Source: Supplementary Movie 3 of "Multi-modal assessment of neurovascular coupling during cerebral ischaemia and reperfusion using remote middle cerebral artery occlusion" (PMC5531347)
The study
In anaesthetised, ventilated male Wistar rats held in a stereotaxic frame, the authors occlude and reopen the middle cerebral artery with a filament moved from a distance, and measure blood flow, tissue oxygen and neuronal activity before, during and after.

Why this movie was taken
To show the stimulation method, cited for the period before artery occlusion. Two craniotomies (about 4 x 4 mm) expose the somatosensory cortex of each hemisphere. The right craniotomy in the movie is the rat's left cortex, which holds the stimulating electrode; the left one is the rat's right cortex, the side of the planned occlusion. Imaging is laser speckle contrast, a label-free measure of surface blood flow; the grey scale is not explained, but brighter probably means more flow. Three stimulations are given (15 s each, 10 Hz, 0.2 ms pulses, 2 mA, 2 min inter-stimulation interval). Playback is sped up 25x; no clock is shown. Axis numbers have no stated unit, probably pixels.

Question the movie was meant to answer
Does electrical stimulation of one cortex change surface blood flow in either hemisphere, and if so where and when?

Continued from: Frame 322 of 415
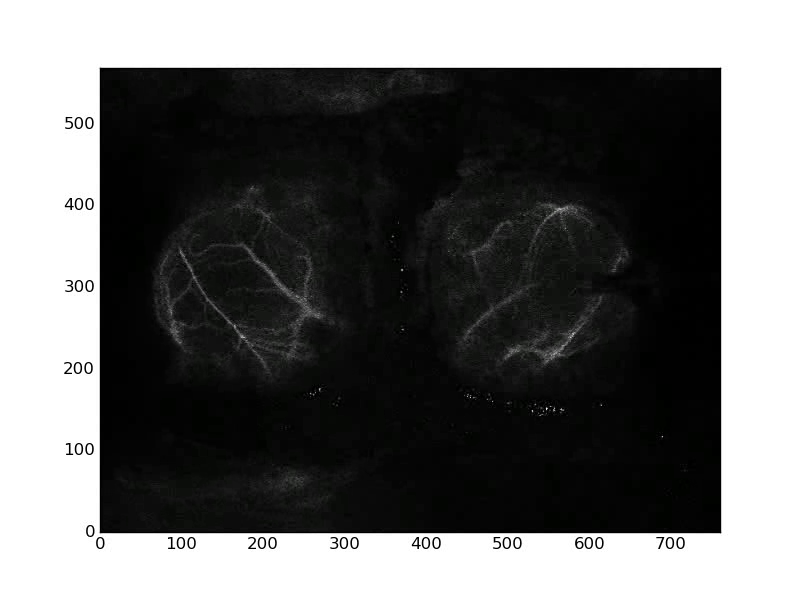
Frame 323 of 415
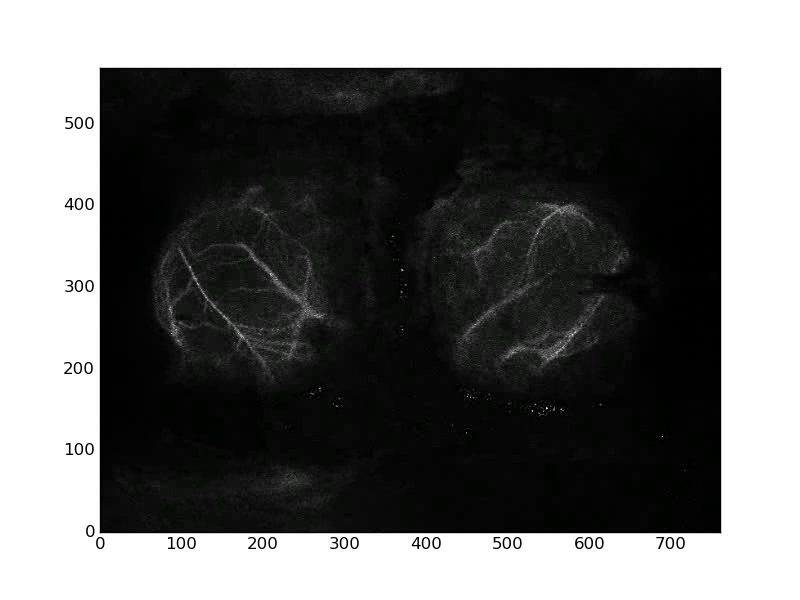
Both cortices continue into the third hyperaemic response. In the stimulated left cortex, flow signal rises for a second successive frame, to about double its resting level in the tissue near the electrode, with gains in the arching branch beyond it and in the branches toward the midline. A two-frame climb makes a passing movement blur at pulse onset less likely. Arteriolar smooth muscle is probably still relaxing as the driven neurons and their neighbours release dilators, so surface branches and microvessels gain flow together. The early ramp resembles the first two, with no sign that the coupling is fatiguing.

The opposite cortex now takes its larger step: tissue between the large oblique branches jumps to about 60% above rest, and the branches beside it gain roughly 20 to 30%. Some of the sharper vessel detail is image refresh, but tissue outside the windows rises only by a few percent, so most of this is a local increase in flow, again probably driven through callosal axons.

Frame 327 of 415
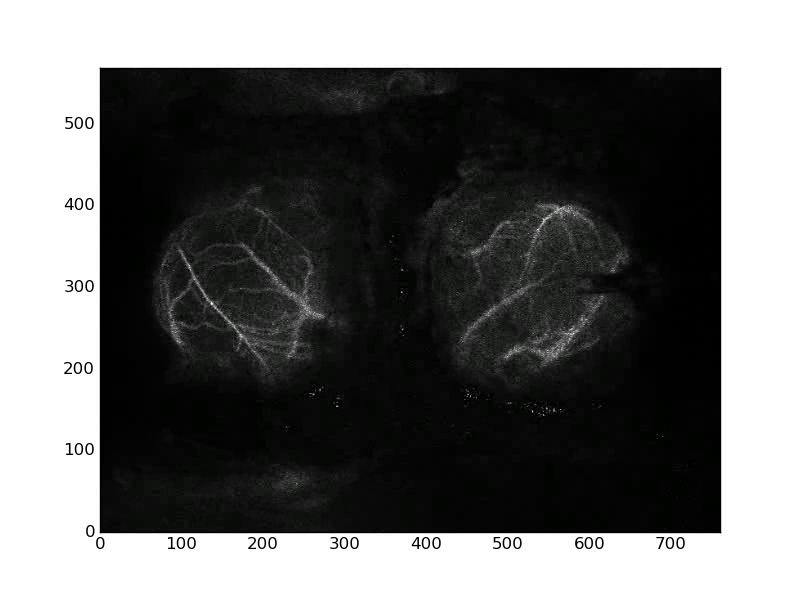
Both cortices keep building the third hyperaemic response. Over four more frames, probably about four seconds, flow signal in the stimulated left cortex climbs to nearly three times rest in the tissue near the electrode, with the arching branch, its fine side branches and the branches on the far side of the shaft gaining too. Tissue toward the midline, which gains far less, has already levelled off. Arteriolar smooth muscle near the electrode is probably still relaxing as dilators accumulate, and the finer branches probably show up because they carry faster flow, not because they are newly opened.

The opposite cortex reaches about twice its resting signal in the tissue between its large oblique branches, and the nearby branches rise by around two thirds. For the third time the same patch has risen with the stimulated side, while the window's margin gains only about a tenth. A systemic pressure rise could contribute that small general part, but not the focus, which points to local neuronal activation, probably callosal.

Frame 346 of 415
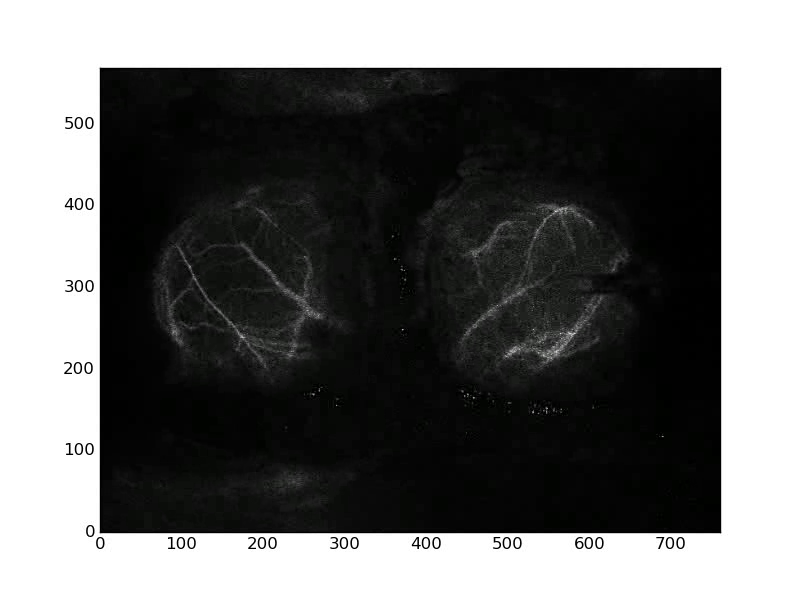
Both third hyperaemic responses reach their peak and turn down about 15 frames after onset. In the stimulated left cortex, tissue near the electrode climbs throughout the probable train to roughly three and a half times rest, then dims together with the branches along unchanged paths. More than half of that gain remains at the end, so arterioles have not yet regained full resting tone. The peak is somewhat higher than in the first two responses, which argues against fatigue.

The opposite cortex holds just over double its resting signal in the tissue between its large oblique branches, then loses about a third of the gain within one or two frames of the turn and most of it by the end. The same sharp edge followed the first two trains, so flow on that side follows the duration of the pulses closely, as expected if callosal input stops when they do.

The stimulated cortex recovers more slowly from its larger, directly driven response. Leftover dilators or firing that continues after the train could explain this, and the frames cannot tell these apart.

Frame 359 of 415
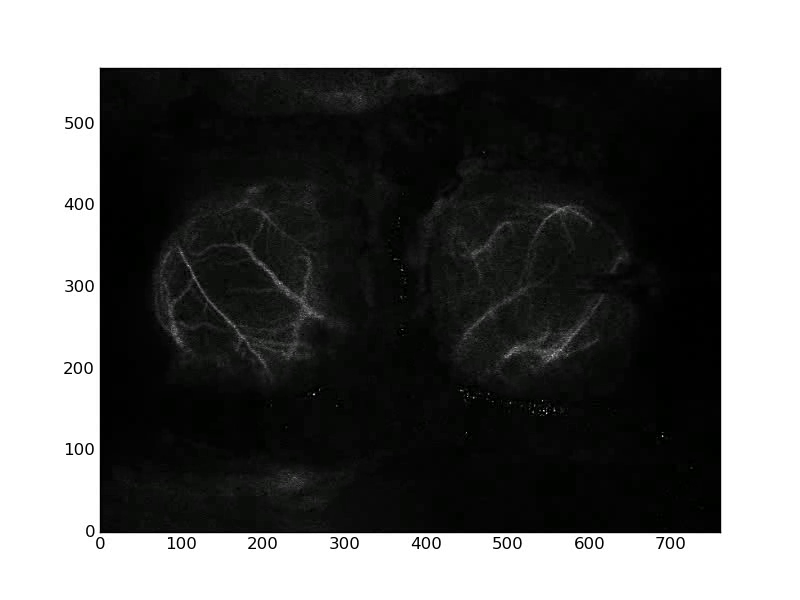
The stimulated left cortex is in the recovery phase of its third hyperaemic response. Flow signal falls progressively in the arching branch, the oblique branch running toward the midline and the tissue around the electrode, steeply at first and more slowly in the last few frames, when some gain still remains. Because branches and tissue dim together along unchanged paths, arterioles are probably regaining tone and cutting supply to the microvessels as leftover dilators clear. At about a second per frame, this is some 20 s after the likely end of the train, so the early-fast, late-slow recovery has now appeared three times, with no visible sign of slowing.

The opposite cortex is finishing its own, smaller tail. Tissue between its large oblique branches goes from about a third above rest to about a tenth, while its branches end close to rest. It remains ahead of the stimulated side in recovery, so the slower decline around the electrode belongs to that tissue and is not a general fall in pressure.

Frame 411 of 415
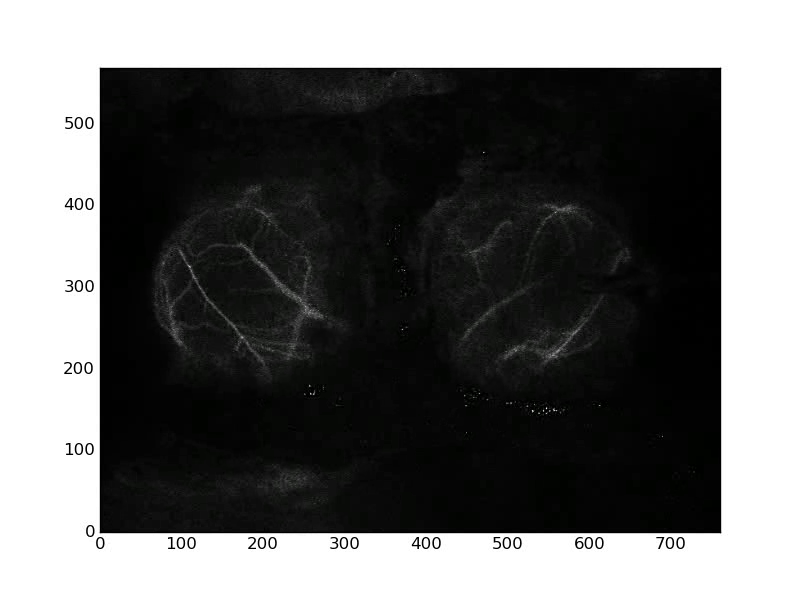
The stimulated left cortex finishes the slow tail of its third hyperaemic response and settles near rest. Flow signal in the arching branch, its fine side branches and the surrounding tissue falls modestly early in the interval, then stays within a few percent of rest. At about a second per frame, this levelling comes 50 to 60 s after onset, as before, so lingering dilators probably clear and arteriolar smooth muscle regains tone at a similar pace after each train. A small residual change in flow could still be missed.

The opposite cortex loses its last few percent early and then keeps steady flow in its main branches and tissue.

Across the movie, each train is followed by a clear, reversible flow increase in both hemispheres: throughout the stimulated window, and in a smaller patch of the opposite cortex that roughly mirrors the electrode. Neurovascular coupling therefore appears intact on both sides before occlusion. The opposite patch starts within about a frame and falls sharply when the train probably ends, as callosal activation predicts, though the axons' part is inferred.

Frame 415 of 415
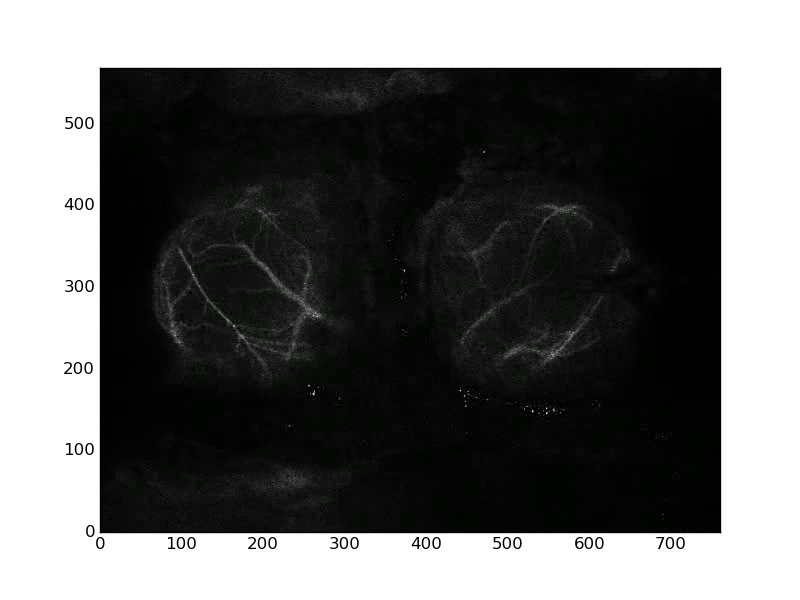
Both cortices stay at rest as the movie ends, with no change in perfusion beyond flicker over these last few frames, probably about four seconds. In the stimulated left cortex, the arching branch, the oblique branch toward the midline and the tissue around the electrode hold the low level reached after the third hyperaemia, so arteriolar tone has probably settled again. The opposite cortex's main branches keep carrying flow, and the patch that responded to each train is quiet; slight differences in fine branches are probably speckle sampling.

At about a second per frame, the third onset was some 93 s ago, so this ending falls within the range where the first two responses had also levelled off. The quiet supports recovery after each train in both hemispheres, to within a few percent, leaving arterioles able to respond before the artery is occluded. A smaller lasting offset cannot be separated from drift.

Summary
Pial vessels supply both somatosensory cortices, and arteriolar tone sets how much blood reaches the microvessels below. Both hemispheres rested until frame 86, when flow signal rose in the stimulated left cortex and, within about a frame, in a patch of the opposite cortex. The same pair of responses began at frames 204 and 322. Onsets 118 frames apart and peaks lasting about 15 frames fit about one second per frame. Near the electrode, tissue signal climbed throughout each train to three times rest or more, then took tens of seconds to fade. The opposite patch about doubled, then fell sharply when the train probably ended. Neither side showed fatigue, and both were near rest by frame 415. The train probably excites neurons and axons, including callosal ones, which prompt release of dilators such as nitric oxide and prostaglandins (PMC4354411). Arteriolar smooth muscle then relaxes and later regains tone. These steps come from other work; the movie shows only flow.

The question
Yes: flow rises in both hemispheres with every train. In the stimulated cortex it rises across almost the whole window from frames 86, 204 and 322, by about 200% near the electrode and 50% toward the midline, peaking near frames 100, 219 and 337. In the opposite cortex it rises over about half the window, centred between the two large oblique branches in a patch that roughly mirrors the electrode: about 95 to 115% in tissue and 35 to 70% in nearby branches. Its margin and tissue outside the windows gain only about a tenth or less, so a systemic pressure rise cannot explain the focus. A one-frame brightening at frames 112 and 265 is not a response. Values are for an uncalibrated display. No stimulus marker or neuronal recording is shown, so the link to the trains rests on number, spacing and duration, and the callosal route is inferred.

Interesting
1. The opposite cortex gains flow although no electrode is there (frames 87–100, 204–219, 322–337). Callosal excitation is likeliest; a route through deeper brain is possible. I am confident of the response, moderately of the route. During focal seizures in rats, opposite cortex became more active yet lost blood volume (PMC4336552), so a rise is not inevitable. Bilateral field recordings, local glutamate block and callosal section would test this.

2. The two sides recover differently (frames 101–135, 219–255, 337–370). The opposite patch loses half its gain within two or three seconds of the train's probable end; tissue near the electrode takes about 12 s. A larger dilator or potassium load, continued firing or direct effects of current on vessels could explain it. I am confident of the difference, not its cause. Field recordings, graded currents and nitric oxide or prostaglandin synthesis inhibitors would help.

3. Tissue toward the midline starts with tissue near the electrode and levels off within a few seconds, while tissue near the electrode keeps climbing until the train ends (frames 86–100, 204–219, 322–337). Horizontal axons, current spread or dilation conducted along vessel walls could recruit it. I am fairly sure of the pattern, less of the cause. Faster imaging with neuronal calcium signals, glutamate receptor block and disrupted endothelial conduction could separate them.

